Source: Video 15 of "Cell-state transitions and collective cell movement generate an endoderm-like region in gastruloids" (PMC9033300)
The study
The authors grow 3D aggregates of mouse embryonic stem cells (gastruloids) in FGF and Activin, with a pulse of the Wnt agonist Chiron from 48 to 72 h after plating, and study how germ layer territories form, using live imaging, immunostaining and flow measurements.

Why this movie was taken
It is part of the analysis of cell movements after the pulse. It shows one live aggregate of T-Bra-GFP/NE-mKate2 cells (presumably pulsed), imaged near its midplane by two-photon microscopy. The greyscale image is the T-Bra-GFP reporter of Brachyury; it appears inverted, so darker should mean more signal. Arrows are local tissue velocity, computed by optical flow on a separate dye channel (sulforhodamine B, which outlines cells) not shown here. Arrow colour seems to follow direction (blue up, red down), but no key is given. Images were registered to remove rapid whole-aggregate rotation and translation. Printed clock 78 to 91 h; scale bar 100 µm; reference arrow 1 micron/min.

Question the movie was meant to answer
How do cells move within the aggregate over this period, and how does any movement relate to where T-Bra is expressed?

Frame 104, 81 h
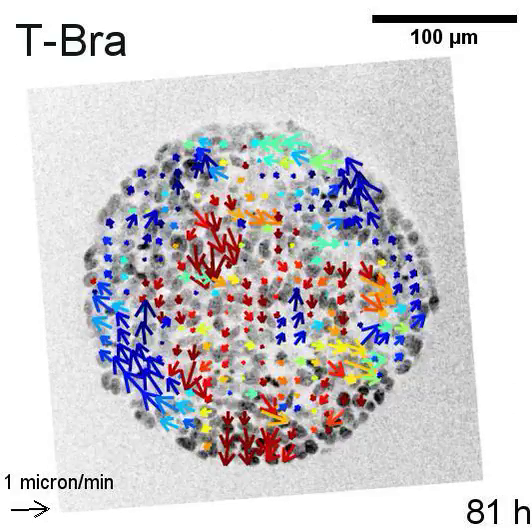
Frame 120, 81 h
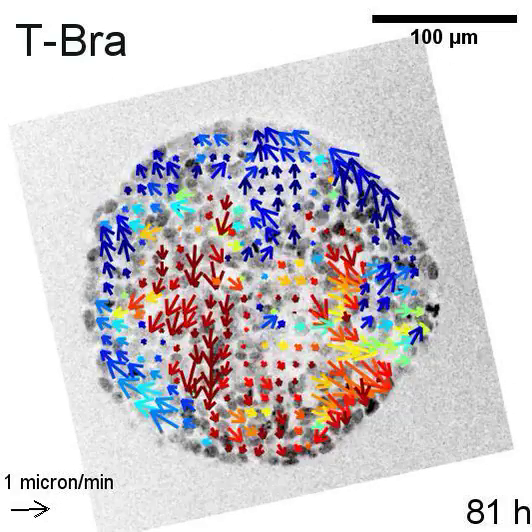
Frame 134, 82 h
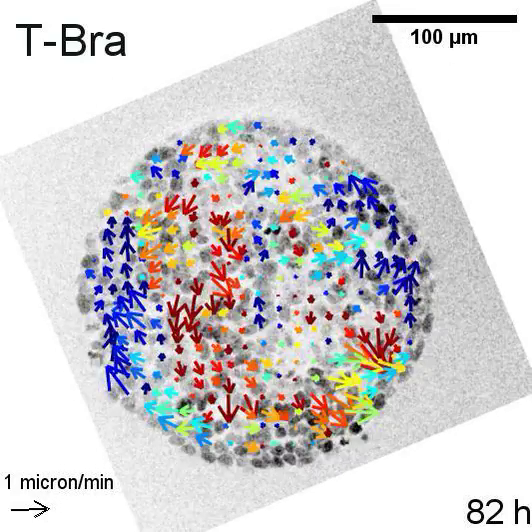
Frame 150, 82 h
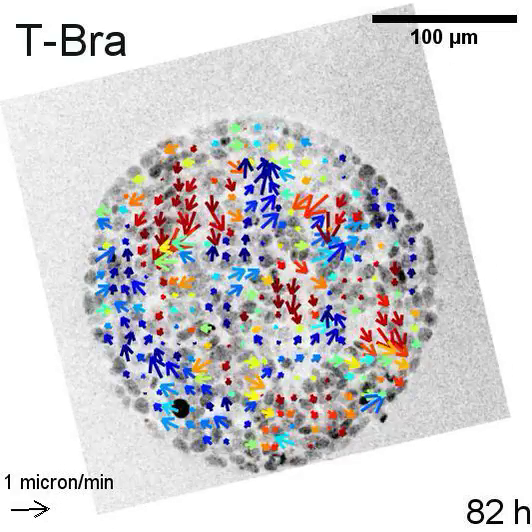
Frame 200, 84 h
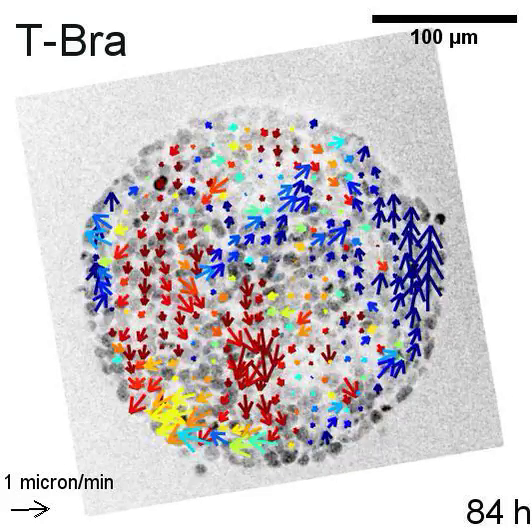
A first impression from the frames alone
The pole forms by loss at the future T-Bra-poor end, with no visible gain at the rich end. Strong T-Bra cells are scattered at 78 h. From about 81 h the upper part progressively pales while the lower part roughly keeps its level, and the top is nearly empty of strong cells by 87-88 h. Simple transport of T-Bra cells toward the bottom would predict gain there. Inference: cells at the top switch the gene off, or rim flow replaces them with weak cells. GFP outlasts transcription, so true shut-off could begin earlier than it appears. Overall fading of the reporter could hide a modest gain below.

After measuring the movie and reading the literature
Mesoderm gene pole forms by fading elsewhere
In one imaged plane of one stem-cell aggregate, nearly all cells start with a Brachyury reporter on, and a one-sided pattern appears because one end and the middle fade while the other end does not gain strong cells; whether the gene itself is switched off was not tested.

Not tested: 3D counts, a constitutive marker, bleaching, transcription, or blocked flow. The strongest cell-level test is significant only with the shorter tracks. What follows concerns one plane of one aggregate.

After a Wnt pulse these aggregates express Brachyury almost everywhere; by day 4 expression sits at one end. The first reader proposed that the pole forms by loss at the far end without gain at the rich end. That pattern is seen. In the main movie the top third falls from 37.9 to 13.5 grey levels between about 80 and 88 h, while the bottom goes from 51.0 to 43.2. In Video 12, the same aggregate without arrows, strong nuclei go from 45 to fewer than 1 at the top, 63 to 20 in the middle and 57 to 50 at the bottom. So the middle loses too. The bottom enlarges, its summed signal rises, and moderately positive nuclei go from 74 to 93 as all nuclei go from 81 to 114.

Could movement alone do this? At 80 h, 3 of 279 nuclei were weak; at 88 h, 74 of 366. Moving cells within the plane cannot create them. Carrying the 80.6 h pattern along the flow predicts 152 at the top, against 53 observed. Tracked top nuclei fade by 0.18 per hour (n=200), bottom nuclei do not (n=175), p=0.0006. With tracks of at least 15 frames the direction holds but p is 0.24 (59 v 47), bright top cells show no fading (n=21), and after 88 h top tracks are flat.

So local loss at the top is well supported; gene shut-off is inferred, since GFP lags and is diluted. Exchange with other planes remains possible. Flow is not irrelevant: only 24% of the bottom third at 88 h had been there at 80.6 h, and from 83 h the bottom is brighter than transport predicts (127 v 109). Continued or renewed expression there is possible, and bleaching could hide a gain. My optical flow was weak, and a third or more of the final top could not be traced.

Two of two aggregates in Video 6 lose signal in the dim half without gain in the bright half, uncorrected and already asymmetric at the start.

The source paper reports the homogeneous start, the global decline and a scheme with T-Bra loss, but no figure I opened separates the ends. Turner 2017 reports a global response to Chi that relaxes to its original position. The pattern is therefore a new case of a known kind; the comparison of fading with flow is what remains, from one aggregate.

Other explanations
A. Downward transport as main cause of the top loss: about 5%. Against: no strong-cell gain below (57 to 50) and 3 of 279 weak nuclei to replace them. But flow is not negligible at the rich end: by my flow only 24% of the bottom third at 88.2 h was in the bottom third at 80.6 h, most coming from the middle. Flow may therefore shape or feed the rich end.
B. Rim flow replaces top cells with weak ones. In this plane about 5%, since the reported rim flow comes from the rich end and weak cells were few. Entry of weak cells from other planes as a sizeable part: about 15%, untested.
C. Bleaching or uniform fading: under 5% as cause of the difference (top -64%, bottom -15%). It may hide a true rise below: between 83.2 and 88.2 h the observed bottom (127) exceeds the transport prediction (109), and likewise in the last two 2-h steps (128 v 118, 128 v 117). So some gain or renewed expression per cell below is possible.
D. Dilution by division without regional difference in expression. Detected nuclei rise similarly at top (80 to 110) and bottom (81 to 114), so dilution alone does not explain the contrast.
E. Focus loss at the top. Unlikely: nuclei there stay detectable and increase.

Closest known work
Nearest: PMC5702072 (Turner 2017; passages read, not whole paper): live T/Bra::GFP shows 'a global transient response to the Chi pulse throughout the gastruloid that relaxes to the original position after the pulse'. Same: broad response, then restriction to one end by loss elsewhere. Differs: no FGF/Activin; no cell tracking against flow in the passages read.
PMC9033300 (source, opened): homogeneous to polar, global decline, cartoon with T-Bra loss.
PMC11607688 and PMC12621816: abstracts only; T polarisation before external Wnt, and a sorting model as rival mechanism.
Left as new: only the regional cell count and the within-track fading compared with flow, in one aggregate.

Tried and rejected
Withdrawn from my first version: that flow contributes little to the pole; a check shows most bottom material arriving from the middle. Merged panel of Video 12 as a linear reference (poor alignment, correlation 0.27). Integrated 2D signal as a budget (non-linear scale, growth). Classes by first-frame brightness (regression to the mean, and weak top cells +0.11 per h); replaced by track-mean classes. Rim and core velocity averages from my flow (weak, one undefined). Video 6 numbers used for direction only.

